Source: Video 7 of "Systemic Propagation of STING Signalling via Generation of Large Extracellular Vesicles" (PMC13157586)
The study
The authors use a Drosophila larval tumour model, in which clones of eye-antennal disc cells express oncogenic RasV12 and lack the polarity gene scribble (scrib), together with human cancer cell lines. They study large extracellular vesicles and test whether STING, a protein of the innate immune response to cytosolic DNA, has any part in their production.

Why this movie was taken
It is one of a set of ex vivo movies comparing RasV12, scrib-/- clones with and without RNAi against Sting. Here the clone is RasV12, scrib-/- with Sting RNAi (line NIG R-3). The eye disc was dissected from a third-instar larva (probably 8 days after egg laying) and kept in culture medium. Clone cells express GFP (green); unlabelled tissue and medium look black. Single panel; confocal projection of a 10 µm stack. The printed clock runs from 0 to about 21 min, with frames about 1 min apart. Scale bar 5 µm.

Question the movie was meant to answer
How does the edge of the GFP-labelled clone behave over time, and are any GFP-positive particles seen outside the tissue?

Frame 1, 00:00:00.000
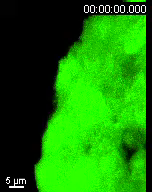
The tumour clone here is a mass of eye-antennal disc cells in which RasV12 drives growth and survival while loss of scrib removes a basolateral polarity determinant. In other work this pairing turns an ordered epithelium into overgrown, invasive tissue, with JNK signalling and a remodelled actomyosin cortex. Such cells can shed large vesicles when the plasma membrane bulges outward and pinches off, carrying cytoplasm, so a vesicle from this clone should carry GFP if the reporter fills the cell. In flies, Sting is best known for relaying cyclic dinucleotide signals to the NF-κB factor Relish. RNAi against it here asks whether it also supports vesicle production. GFP marks clone cells; it reports neither Sting level nor knockdown efficiency.

At the start, the clone forms a cohesive mass with a continuous free margin. Its shallow steps and bulges, several micrometres long, probably follow the contours of individual cells or small groups. No rounded bleb or stalked bud stands out from the margin, and no GFP-positive particle is visible in the medium. GFP varies between regions, probably from differences in expression and cell thickness, and the dark gap deep in the mass could be unlabelled cells or a space. Very small or dim vesicles could be missed, and one frame cannot show whether the edge is quiet.

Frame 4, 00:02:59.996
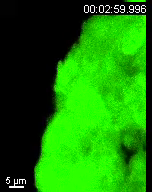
The clone margin makes small local shape changes while the tumour mass stays cohesive. At the corner of one cell or small group along the upper margin, a knob about 1 µm across appears by 1 min, standing out by roughly half that, and is still there but less distinct at 2 min. The cells behind it have not moved by then, so this bulge belongs to the cell surface. A small patch of cortex probably yields to internal pressure. By 3 min the knob has given way to a short peak with a notch beside it, and a sharp step lower down has become a smoother curve. In that last minute the whole clone also slides about 0.6 µm along its length, so part of the second change may be tissue movement rather than retraction of the knob.

Deeper in, a dim patch below the bright cell of the upper lobe shrinks to about two-thirds of its area. Bright neighbours may be closing over it, though a slow change in depth would look the same. The knob forms no neck and no GFP-positive particle appears, so it was probably reabsorbed rather than shed. Without the control clone these ripples cannot be tied to the knockdown.

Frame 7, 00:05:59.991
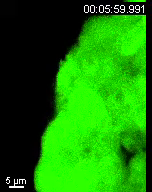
The same corner cell or small group keeps reshaping its free surface without shedding anything, while the clone as a whole creeps further along its length. Its short peak and notch flatten into a blunt corner by 4 min and a rounded one by 5 min, then a smaller, ragged tip with a notch returns at 6 min. The little point at the lower end of this bulge also smooths away after 3 min. Cells and the gap deep inside have shifted about 1 µm from their starting places by 6 min. Measured against those cells, the upper shoulder and the lower end each sit about 0.5 µm further in than at the start. The surface is therefore drawing in slightly, as a contracting cortex would make it do, and the returning tip is only weak evidence for a protrusion cycle.

The dim patch below the bright upper cell keeps shrinking, to about half its first area, so the deeper cells may be packing together, or the focal depth may be changing. The cells behind the edge keep their outlines, with no sign of rounding or gross lysis; their GFP is at the display ceiling, so a modest loss would not show. No neck forms and no GFP-positive particle is visible in the medium through 6 min.

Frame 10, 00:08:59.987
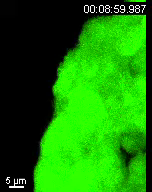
The bulging cell or small group pushes its lower end outward while the tumour edge stays continuous. Its ragged upper tip and notch persist at 7 min, round off by 8 min and become a slightly stepped slope by 9 min. The lower end then projects as a blunt point. Relative to the cells behind it, this part has advanced about 0.6 µm since 6 min, mostly in the last minute, after a hint at 7 min that softened at 8. The upper shoulder stays slightly drawn in, so one cell may be relaxing its cortex at the lower end while keeping it taut above.

The whole clone is still moving. The bright cell behind the bulge and the deep gap shift together, reaching about 1.5 µm from their starting places, so much of the slope's changed position is tissue displacement, and the local change at the lower end is smaller than it looks. The cause could be the disc settling in its medium or slow tissue contraction. The dim patch below the bright upper cell is down to about a third of its original area. The point keeps a broad base with no neck, and no GFP-positive particle is visible in the medium.

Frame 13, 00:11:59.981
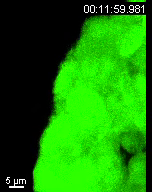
The bulging cell or small group evens out into a smooth, convex surface. The blunt point at its lower end is gone by 10 min and does not return at 11 or 12. Against the cells behind it, the point itself withdraws only about 0.3 µm, while the dimmer stretch of surface just below fills out by a few tenths of a micrometre and its GFP rises by a tenth or so. The two parts meet in one curve, as expected if cytoplasm or cortical tension spreads more evenly along the free surface; a change in focal depth could also brighten the dim stretch. Above, the stepped shoulder becomes a continuous slope up to the neighbouring lobe, sitting about 0.8 µm further in than at the start. Nothing separates and no particle appears beside the surface, so the point was not visibly shed.

The tissue reaches its greatest displacement so far, nearly 2 µm along the clone at 10 to 11 min, and starts to slip back at 12, so the deep gap and large bright cell travel together with the edge. The bright cell of the upper lobe has slid about 1 µm and is cut by the frame, so its changed outline is not good evidence that it is narrowing.

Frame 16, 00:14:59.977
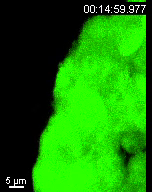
The bulging cell or small group sharpens its upper corner again while the clone slides partly back. Its outline stays convex at 13 min and is rounder, with the lower end slightly prominent, at 14 min. By 15 min, a small angular tip stands at the upper shoulder and the surface below it has straightened. The gap and the bright cells behind the edge return by about half a micrometre by 13 to 14 min and move forward again at 15. Relative to those cells the shoulder stays about 0.7 µm further in than at the start, so the new tip is a change of angle of a few tenths of a micrometre and not a large protrusion. A tip at roughly the same corner as at 3 and 6 min could mark a locally weak patch of cortex or a cell junction, but a fixed irregularity exposed as the tissue rocks fits almost as well.

On the slope above, a dim fringe stands slightly proud at 15 min; its weak GFP would fit a thin edge of cytoplasm or a low ruffle. Both features remain broadly joined to the clone, and no GFP-positive particle is visible in the medium, so the edge is reshaping again without detectable shedding.

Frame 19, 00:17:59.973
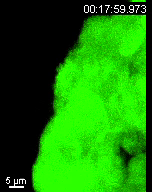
The bulging cell or small group keeps reworking its upper shoulder, and this time it advances relative to its own cells. The angular tip softens into a more rounded shoulder by 16 min, a small corner is back at 17, and by 18 min the shoulder is broader and ragged, with a shallow notch. It now sits about 0.4 to 0.5 µm further out than at 15 min even after the movement of the whole tissue is allowed for, which brings it almost back to its starting position. A patch of cortex that relaxes or ruffles would fit, though a shift in the projected depth could add to it. The dim fringe on the slope above has mostly merged into the margin by 16 min, so it was probably a low fold or thin cytoplasmic edge rather than a bud in progress.

Below the shoulder, the free surface bows outward at 17 min and straightens by 18. The large bright cell and deep gap again slide together, to nearly 2 µm from their starting places at 17 min, then ease back slightly at 18, so the clone is rocking along its length as its edge changes. No neck forms and no GFP-positive particle is visible in the medium, leaving remodelling without detectable shedding through 18 min.

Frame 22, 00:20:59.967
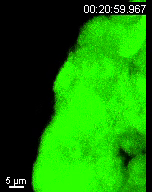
The bulging cell or small group draws in its upper shoulder abruptly, by about 1 µm between 18 and 19 min, while the cells behind it shift only about 0.2 µm. This is the largest local edge movement of the sequence, and a patch of cortex contracting could produce it at this speed. The lower end then stands out as a blunt, broad-based point at 20 and 21 min. It hardly advances, though: the shoulder above has withdrawn and a notch below it has deepened by about 0.4 µm, so the point is left prominent by retraction on both sides. On the slope above, a dim fringe reappears at 19 min and by 21 forms a small step against the upper lobe, whose outer corner has rounded. This could be a thin fold at a cell boundary, although changing tilt could contribute.

The deep gap and large bright cell end about 1.5 to 2 µm from where they began, so the clone has moved as well as reshaped. No neck forms, and no GFP-positive particle appears in the medium. Across 21 min, this Sting RNAi clone remodels its edge without detectable shedding, but this one clone cannot show that Sting loss is the cause.

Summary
RasV12 drives growth and survival in these eye-antennal disc cells, while loss of scrib weakens polarity. In other systems, large vesicles form when the cortex yields, the membrane bulges and its neck is cut. Here, Sting RNAi clone cells reshape their free surface but remain a cohesive mass. Two movements are mixed. The whole tissue slides along its length, by about 1 µm at 6 min and nearly 2 µm at 10–11, partly back at 13–14, then out to nearly 2 µm again by 17–21; the upper lobe moves about half as far. On top of this, one upper bulging cell or small group changes shape relative to the cells behind it. A knob about 1 µm across appears at 1–2 min, before the tissue moves. The lower end advances about 0.6 µm between 6 and 9 min and merges into a smooth curve at 10. The upper shoulder, drawn in by 12 min, comes out again at 18 and withdraws about 1 µm by 19. Local actomyosin tension is a plausible cause, but no actin or myosin reporter shows it.

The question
The clone edge stays continuous. Allowing for tissue sliding, most of it changes by about 0.5 µm or less; the upper shoulder changes by up to about 1.5 µm and the lowest stretch creeps outward by about 1 µm. The projections keep broad bases and none visibly forms a neck or detaches. No GFP-positive particle appears outside the tissue in any of the 22 frames. Moderately bright particles 1 µm across would have been visible; dimmer, smaller, brief or out-of-depth ones could be missed. For this margin, the descriptive answer is fairly clear. The paper's comparable RasV12, scrib-/- clone without Sting RNAi (Video 5) looks very different, with rounded GFP-positive particles about 2–3 µm across beside and beyond its edge from the first frame, some drifting freely. The clone with another Sting RNAi line (Video 6) has a continuous edge without clear particles. This contrast fits a role for Sting in vesicle production, but a few chosen fields cannot establish it: that needs counts over many clones and proof of knockdown.

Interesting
One upper corner forms a tip at 3, 6, 15 and 18 min. It could be a weak cortical patch or cell junction, but confidence is low because the tissue rocks over the same period and could expose a fixed irregularity. The advance at 18 min and withdrawal by 19 are the best evidence for a true local movement. Faster volumetric imaging with membrane, F-actin and myosin reporters would test this.

Below the bright cell of the upper lobe, a dim patch shrinks to about a third of its first area by 9 min and then stays small. I am confident that it shrinks in the projection, but not why: neighbouring cells may close over it, or the focal depth may change. The bright cell itself slides about 1 µm and is cut by the frame, so its longer outline is not evidence of elongation. Full z-stacks with a membrane label would separate these.

Beside the deep gap, a rounded, dim GFP profile is present from the first frame to 21 min and moves with the gap. It could be a rounded cell, a dying cell or material enclosed in a tissue space; I am confident of the profile, not its identity. Z-stacks with membrane, DNA, phospho-histone H3 and Dcp-1 labels would distinguish these, and show whether vesicles might be released internally.

